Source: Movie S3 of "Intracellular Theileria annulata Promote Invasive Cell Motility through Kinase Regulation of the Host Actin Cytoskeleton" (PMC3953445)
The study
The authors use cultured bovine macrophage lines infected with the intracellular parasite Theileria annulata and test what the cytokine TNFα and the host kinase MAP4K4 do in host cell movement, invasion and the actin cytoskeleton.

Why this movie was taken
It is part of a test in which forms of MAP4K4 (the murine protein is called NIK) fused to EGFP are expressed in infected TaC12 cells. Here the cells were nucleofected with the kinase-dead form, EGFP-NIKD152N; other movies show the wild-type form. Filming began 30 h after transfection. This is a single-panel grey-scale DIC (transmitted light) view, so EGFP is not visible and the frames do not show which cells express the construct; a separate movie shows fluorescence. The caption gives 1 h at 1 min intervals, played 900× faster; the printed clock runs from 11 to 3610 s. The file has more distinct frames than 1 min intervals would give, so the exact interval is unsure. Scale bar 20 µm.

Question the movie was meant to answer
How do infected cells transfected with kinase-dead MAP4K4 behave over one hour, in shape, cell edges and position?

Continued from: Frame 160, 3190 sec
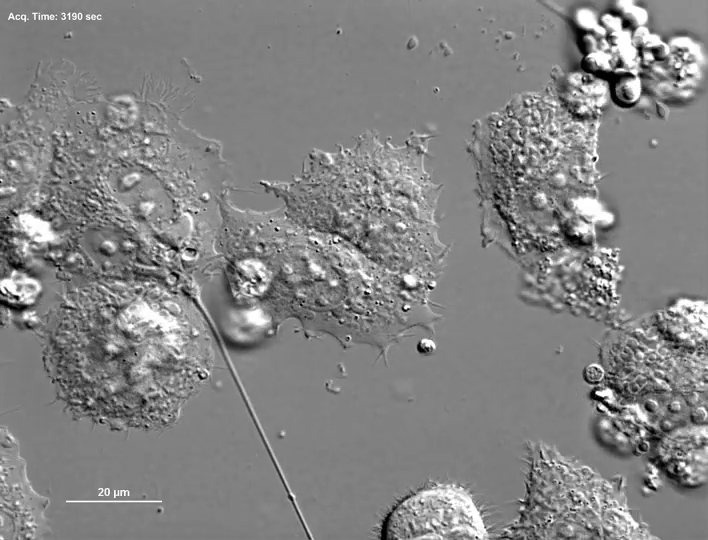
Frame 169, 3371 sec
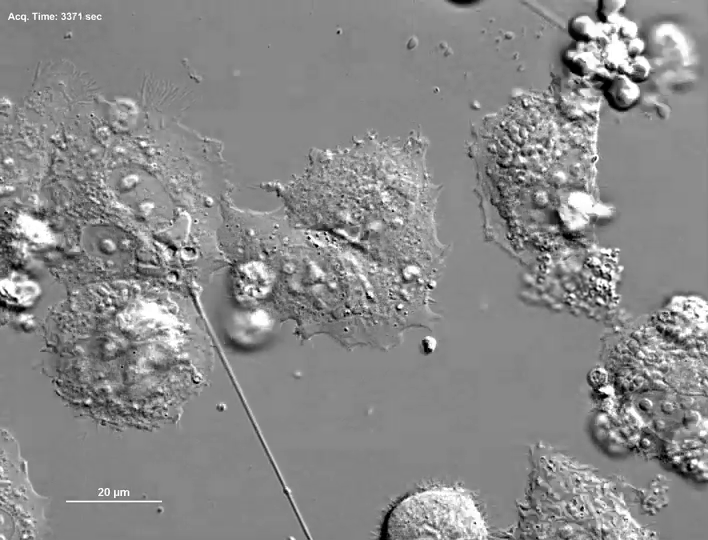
The collapsed upper-right cells form a rosette of nearly spherical blebs by 3371 sec, still without respreading. Blebs this smooth and lasting suggest membrane separated from cortex that is not rebuilt beneath it, which favours apoptosis but does not prove it. A straight strand still reaches the cluster, so it is probably tethered rather than free. Its granular companion blurs and loses detail, probably because it lifts out of focus. From 3310 sec a smooth, rounded, out-of-focus body enters at the edge of view where the flat neighbour withdrew. It could be that neighbour, now rounded and lifted, but its identity cannot be traced.

The attached cells again reclaim short-lived protrusions. The D152N cell's branched spike is gone by 3251 sec, leaving shallow arcs between anchors. The tall cell's pointed lower-left sheet narrows but persists, while its right margin loses spikes and becomes straighter, consistent with cortical tension. In the left group, the fan of retraction fibres stays in place as the margin behind it remains withdrawn. A granular clump that has drifted between the lower-right and conical cells reaches the conical cell, so it is loose material rather than part of either. Nuclei and the long tether hold position, with no migration.

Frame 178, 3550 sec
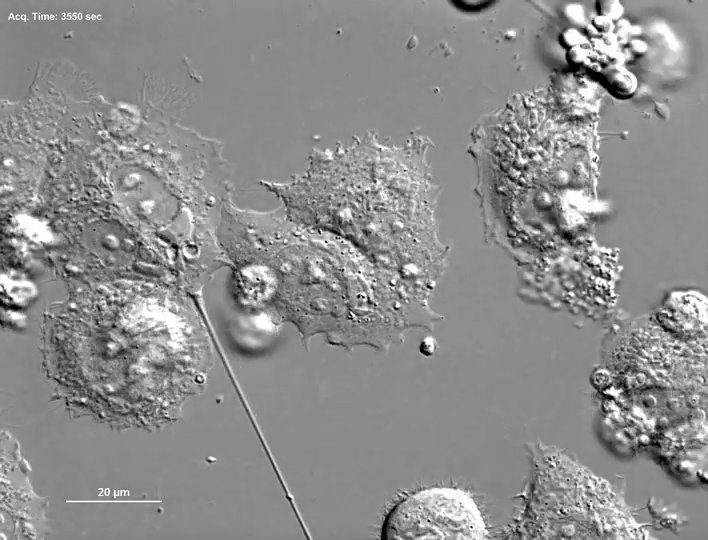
The attached macrophages end the hour as they spent it, reworking their edges without migrating: nuclei and the long tether still hold position. The tall cell raises fine spikes at its upper left by 3430 sec that are mostly gone a minute later. By 3550 sec a straight, thin process ending in a small knob projects from its previously smooth right margin. Its appearance within about a minute favours a filopodium, perhaps touching debris, over a retraction fibre. In the central pair, the upper cell's left corner draws out to a sharper point, while the D152N cell's margin cuts into deeper arcs between anchors, as tension again pulls against adhesion. In the left group, the fan of retraction fibres is still fixed to the substrate.

The collapsed cluster still does not respread; its spherical blebs become smaller and more elongated by 3550 sec, to which rotation may contribute. Apoptosis remains likely but unproven. This group shows no bright EGFP, so strong D152N expression is not an obvious cause of the collapse. The D152N cell itself stays put, but so do its neighbours without bright EGFP, so its lack of travel cannot be read as inhibition from this movie.

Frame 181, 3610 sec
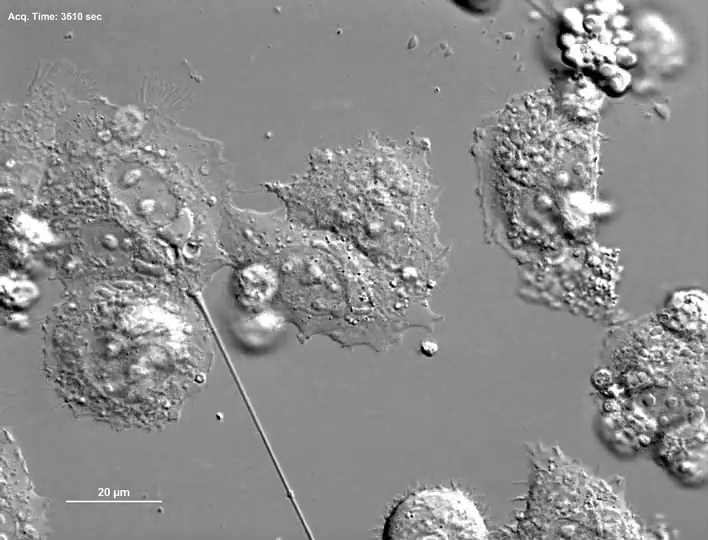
The attached macrophages again undo protrusions within a minute without moving their bodies. The tall cell's knobbed process is gone by 3610 sec, leaving only short spikes on its right margin. A lifetime this short supports a filopodium, though it could also have detached from debris. In the central pair, the upper cell's right corner changes from branched spikes to a rounded knob, and the D152N cell's pointed lower-left margin becomes shallower arcs, consistent with actin turnover and shifting tension between adhesions.

The collapsed cluster's blebs look rounder and more tightly packed again, so the elongation at 3550 sec was probably rotation or a brief shape change rather than a new phase. It still does not respread, which keeps apoptosis likely but unproven.

Nuclei and the long tether hold position to the end. Over the hour the D152N cell's nucleus has shifted only about 4 µm, against 2 to 4 µm for attached neighbours without bright EGFP. Its edges stayed active, and one side crept outward early and then stopped, but it never became a migrating cell.

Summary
Theileria-transformed macrophages shape their edges through a balance of actin protrusion, adhesion and contraction. Here that balance kept margins active but gave almost no net travel: from 11 to 3610 sec, the tracked nuclei of attached cells shifted only about 2 to 4 µm and the long tether stayed in place. Spikes, ruffles and small sheets usually came and went within minutes. The lower cell of the central pair, the one with bright EGFP-NIKD152N in the matching fluorescence movie, repeatedly recut its lower margin into arcs between anchored points; its far side crept about 5 µm outward by 1211 sec and then held. In the left group, one cell's top process failed near 970 sec, spread again by 1271 sec and stayed spread. The cell beside it opened a sheet by 1811 to 1871 sec, which drew back from about 2710 sec and had largely withdrawn by 3130 sec, leaving a fan of fixed retraction fibres. Neither cell body followed.

Adhesion failed in the upper-right group. Blebbing began between 1871 and 1930 sec, the cells condensed by 2110 sec, and the flat neighbour pulled away between 2410 and 2471 sec, leaving strands and fragments on the substrate. The blebbed cluster never respread, so apoptosis is likely but unproven; in gels these cells also bleb during normal invasion (PMC3782453). The central pair's strand can be traced through most of the hour, so its brief disappearances were probably focus changes.

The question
With its companions, the movie answers this for one cell. The bright D152N cell kept filopodia, scalloped margins and a slow lateral spread, but did not polarise or travel: its nucleus shifted about 4 µm (compare 11, 1211, 2410 and 3610 sec). The one bright cell in the wild-type movies moved about 37 µm in the same hour while its neighbours moved 3 to 8 µm, and its outline changed by about 10% of its area per minute against 4% for the D152N cell. The wild-type kinase therefore goes with migration, and the kinase-dead form does not reproduce it. Whether D152N inhibits movement cannot be judged, because neighbours without bright EGFP also stayed put, there is one bright cell per condition, and no empty-EGFP control is shown. The upper-right collapse occurred in cells without bright EGFP, so strong expression is not an obvious cause.

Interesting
1. The flat cell withdrew six to nine minutes after its neighbour collapsed, while taut strands joined the two. Mechanical pulling, a shared death signal or nucleofection damage could link them; coincidence is possible. Confidence is low. Annexin V or caspase imaging with EGFP, traction force microscopy and mock-nucleofected controls would test this.

2. The domed cell at the bottom is broad and spiky at 11 sec but has a smoother, rounder, steeper rim from 2110 sec, with fine spikes remaining. This could be mitotic rounding, with retraction fibres holding the cell, or simple contraction. Confidence is low because the cell is cropped and focus shifts. DNA imaging or phospho-histone H3 staining would decide.

3. The left group's second cell retracted its sheet but left 5 to 7 µm fibres that did not move to the end of the movie, so adhesions outlasted the membrane. In carcinoma cells MAP4K4 promotes focal adhesion disassembly, and its loss stabilises adhesions (PMC10300198). The arcs anchored between points on the D152N cell could reflect the same slow release, but this left-group cell is not brightly EGFP-positive, so the behaviour need not depend on D152N. Confidence is high for retraction fibres, low for a MAP4K4 link. Live paxillin and LifeAct imaging in wild-type, D152N and EGFP-only cells would test it.

